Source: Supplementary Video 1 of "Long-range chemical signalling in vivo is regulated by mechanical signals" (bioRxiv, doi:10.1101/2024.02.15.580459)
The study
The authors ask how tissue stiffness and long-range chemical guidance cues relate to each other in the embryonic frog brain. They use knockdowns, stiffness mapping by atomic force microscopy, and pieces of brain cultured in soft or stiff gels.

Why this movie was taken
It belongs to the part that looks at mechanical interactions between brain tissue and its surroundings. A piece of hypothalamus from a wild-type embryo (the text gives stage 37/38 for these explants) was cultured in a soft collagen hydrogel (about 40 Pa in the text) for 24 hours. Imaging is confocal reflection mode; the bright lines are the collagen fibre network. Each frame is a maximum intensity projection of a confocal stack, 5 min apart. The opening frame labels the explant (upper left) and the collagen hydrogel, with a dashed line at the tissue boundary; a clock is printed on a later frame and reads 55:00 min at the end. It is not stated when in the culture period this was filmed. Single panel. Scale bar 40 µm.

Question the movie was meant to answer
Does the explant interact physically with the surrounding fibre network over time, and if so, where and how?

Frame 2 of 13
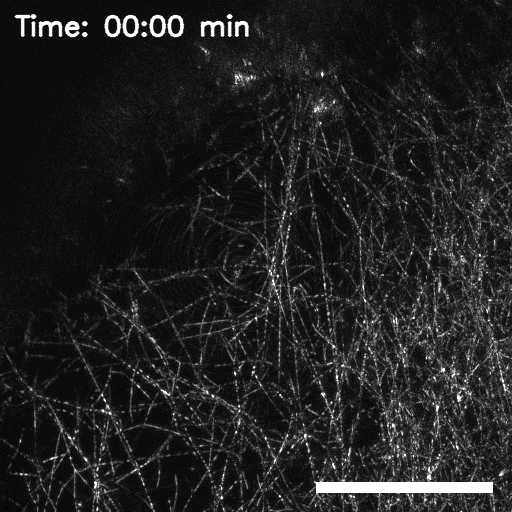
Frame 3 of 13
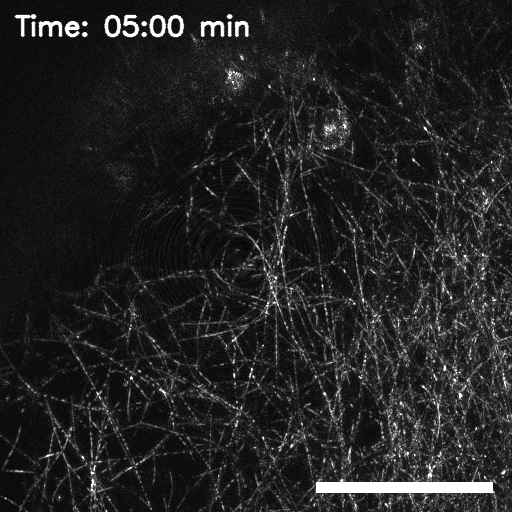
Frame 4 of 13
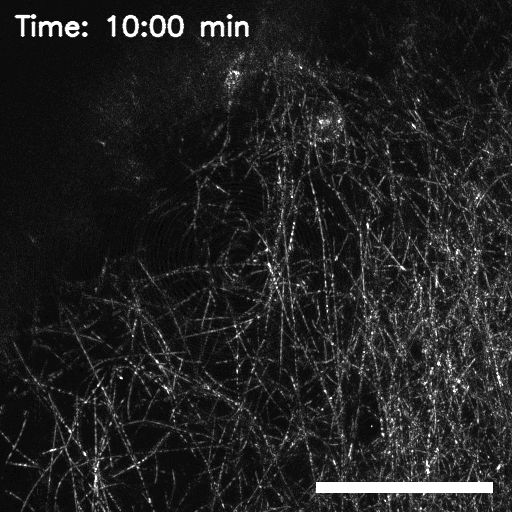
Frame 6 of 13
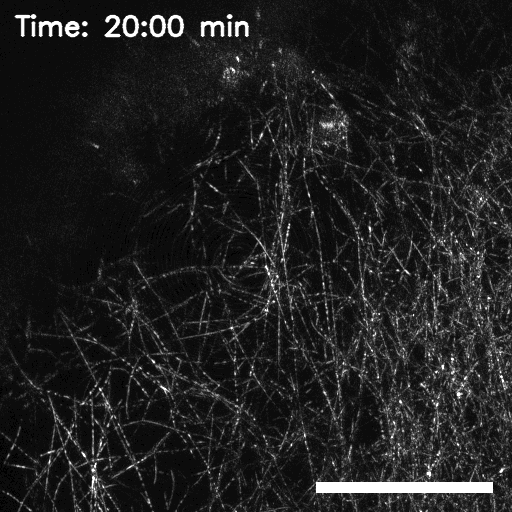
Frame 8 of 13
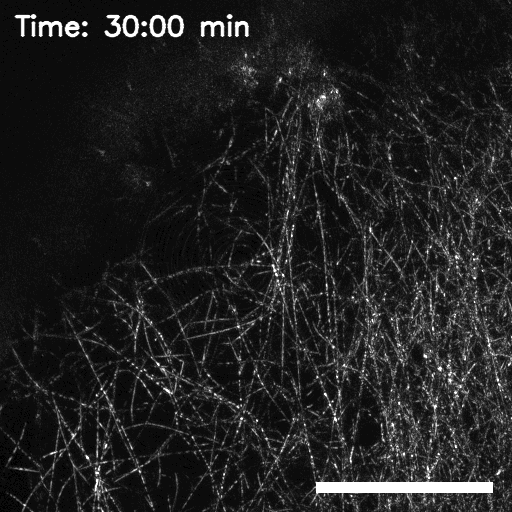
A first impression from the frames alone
The explant interior appears to make one slow excursion while the collagen makes two faster ones. Seen: a pair of faint spots inside the tissue is dim at 0 min and diffuse at 5 min, then becomes two sharp spots from about 10 to 40 min. By 50-55 min it has faded and returned close to its opening position. By eye, the spot farther from the gel shifts several micrometres between 0 and 10 min and the other shifts less, so their separation and orientation change. That configuration is largely held through the collagen relaxation at 15-20 min and lost mainly between 45 and 50 min. The collagen relaxes twice over the same period. Inference: the tissue may hold one long deformation, or tilt through depth, with shorter tugs at its surface superimposed. The notes followed only landmarks at the margin. The spots are faint, and pairing them between 0 and 10 min is uncertain.

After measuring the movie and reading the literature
Spots in brain tissue share collagen's two swings
In one cultured piece of frog brain, two faint spots just inside the edge change their arrangement once and go back, but both also swing sideways twice together with the nearby collagen, so the film does not show tissue and gel moving on separate clocks, and whether the slow change is real tissue movement is untested.

The tests that would settle the slow change, tracking in the original z-stacks, a tissue label or a myosin inhibitor, cannot be run here. Everything below concerns one pair of spots in one explant.

The first reader saw two faint reflections behind the explant's border rearrange once while the collagen relaxed twice. The rearrangement is there: the pair lengthens from 8.9 to about 11-12 µm, turns from about 20 to 45 degrees, holds through the collagen relaxation at 15-20 min, and returns between 45 and 50 min.

The contrast in the title fails, in 2 of 2 spots. Each also swings sideways twice after far-gel drift correction: A up 4.4, down 2.4, up 3.4, down 5.2 µm; B up 4.5, down 1.3, up 3.4, down 5.3. Near-border collagen does the same in 48 of 52 patches, against 20 of 45 beyond 50 µm. Midpoint and near gel correlate at 0.84, and at 0.80-0.88 when any frame is dropped. The phase-randomised p of 0.014 does not survive correction for seven tests and is 0.06 without drift correction. A border cell nearer the top shows almost no first swing, and 6 of 12 other tissue patches correlate weakly, so I claim shared swings for these two spots and the adjoining gel, not for the whole explant.

Is there a long tissue deformation beneath the swings? Evidence is thin. At the trough near gel has recovered 55% of its first swing, A 54% and B 29%, so only B holds more than the gel. The pair's change coincides with a frame-wide vertical shift of the picture (r = 0.90) that is drift, since it disappears from the gel after correction. Rigid drift cannot rearrange two spots, but tilt or refocusing accompanying it might. A occupies one of two sites, never both, in 12 of 12 frames, dim and flat in one, mostly bright and tilted in the other. One tilting object and two alternating facets both fit a maximum projection. Cell reflections vary through intracellular motion.

Movie S2 cannot test this; its tissue moved under 1 µm (median) before Cytochalasin D.

The paper says cells dynamically pulled on the matrix. Fig. 5 and the supplement give static maps and maxima, with no interior tracks or time course found. Tumour spheroids in collagen twitch over 20 min on a sustained pull, the nearest known behaviour.

Verdict: the rearrangement is seen; separate clocks are not supported; the slow part is unresolved between tissue movement, tilt and switching reflections.

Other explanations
1. Two reflectors or facets light in turn as the margin tilts or focus shifts (about 30%). FOR: A jumps 17 px relative to B between 0 and 5 min and 15 px between 45 and 50 min; two sites are mutually exclusive in 12 of 12 frames ('high' 1.2-2.1 SD at 0, 50, 55 min and 6-27 SD in the other 9; 'low' 9.7-12.5 SD in those 3 and 1.4-3.2 SD in the 9). AGAINST: brightness and streak angle change partly gradually. One moving object would also be exclusive.
2. Stage or focus drift drives the slow part (about 20% as sole cause; overlaps 1). FOR: raw vertical gel shift follows the pair offset, r = 0.90, >0.6 in 45 of 45 far patches; after far-gel correction this vanishes (median -0.08 near, -0.53 far; >0.6 in 5 of 52 near patches), so it is a frame-wide shift and not gel strain. A frame-wide shift coinciding with the spots' change is suspicious. AGAINST: rigid xy drift cannot change A-B; A's drift-corrected vertical range is 4.7 µm.
3. Granules moving inside one marginal cell (about 15%; overlaps). B lies on the rim of a speckled round patch. Does not explain the shared swings.
4. Interior on its own slow clock, independent of the gel (about 5%). Contradicted in 2 of 2 spots.

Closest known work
Nearest: PMC7192581 (opened, passages), tumour spheroids in collagen. Spheroids of primary Luminal B cells show repeated twitches of about 20 min, relaxing and re-contracting the matrix, on top of a larger sustained contractility. Same: repeated reversible matrix motion around a cell aggregate in collagen. Differs: cancer cells, radially symmetric, matrix only. Left as new: only that, in one brain explant, two reflections inside the margin swing with the gel, plus one unresolved rearrangement of the pair.
PMC6414652 (opened, passages): single cells stretch fibres, matrix recoils as the cell moves; single cells, synthetic fibres.
PMC7854660 (opened, passages): label-free imaging of spheroids in collagen; cell scattering varies in time through intracellular motion while collagen is stable (bursts 10-15 s apart), a caution for landmarks.
Abstracts only: PMC4909212, PMC12516192.
Seven searches found no paper tracking a brain explant's interior against its gel.

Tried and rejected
First scale (0.0998 µm/px) was wrong; corrected in a check. First tracker clipped at 14 px; widened. Patch-count run crashed and was repeated with a fix. Fixed-template matching of A fails at 0 and 50-55 min (0.4-0.5) because A changes shape; peak centroids were used, so pairing remains an assumption. A rod inside the border jumps at 10-15 min and was dropped. Two bright border cells: one gives r = 0.48 with the spots and almost no first swing, the other's track jumps; a check shows both changing shape. They do not support the shared first swing. Withdrawn from my first draft: that gel and tissue share the slow component (gel's part is a frame-wide shift), and that tissue recovers less than gel between swings (true of B, not A). Separate slow clock: rejected. Rigid xy drift alone: rejected.

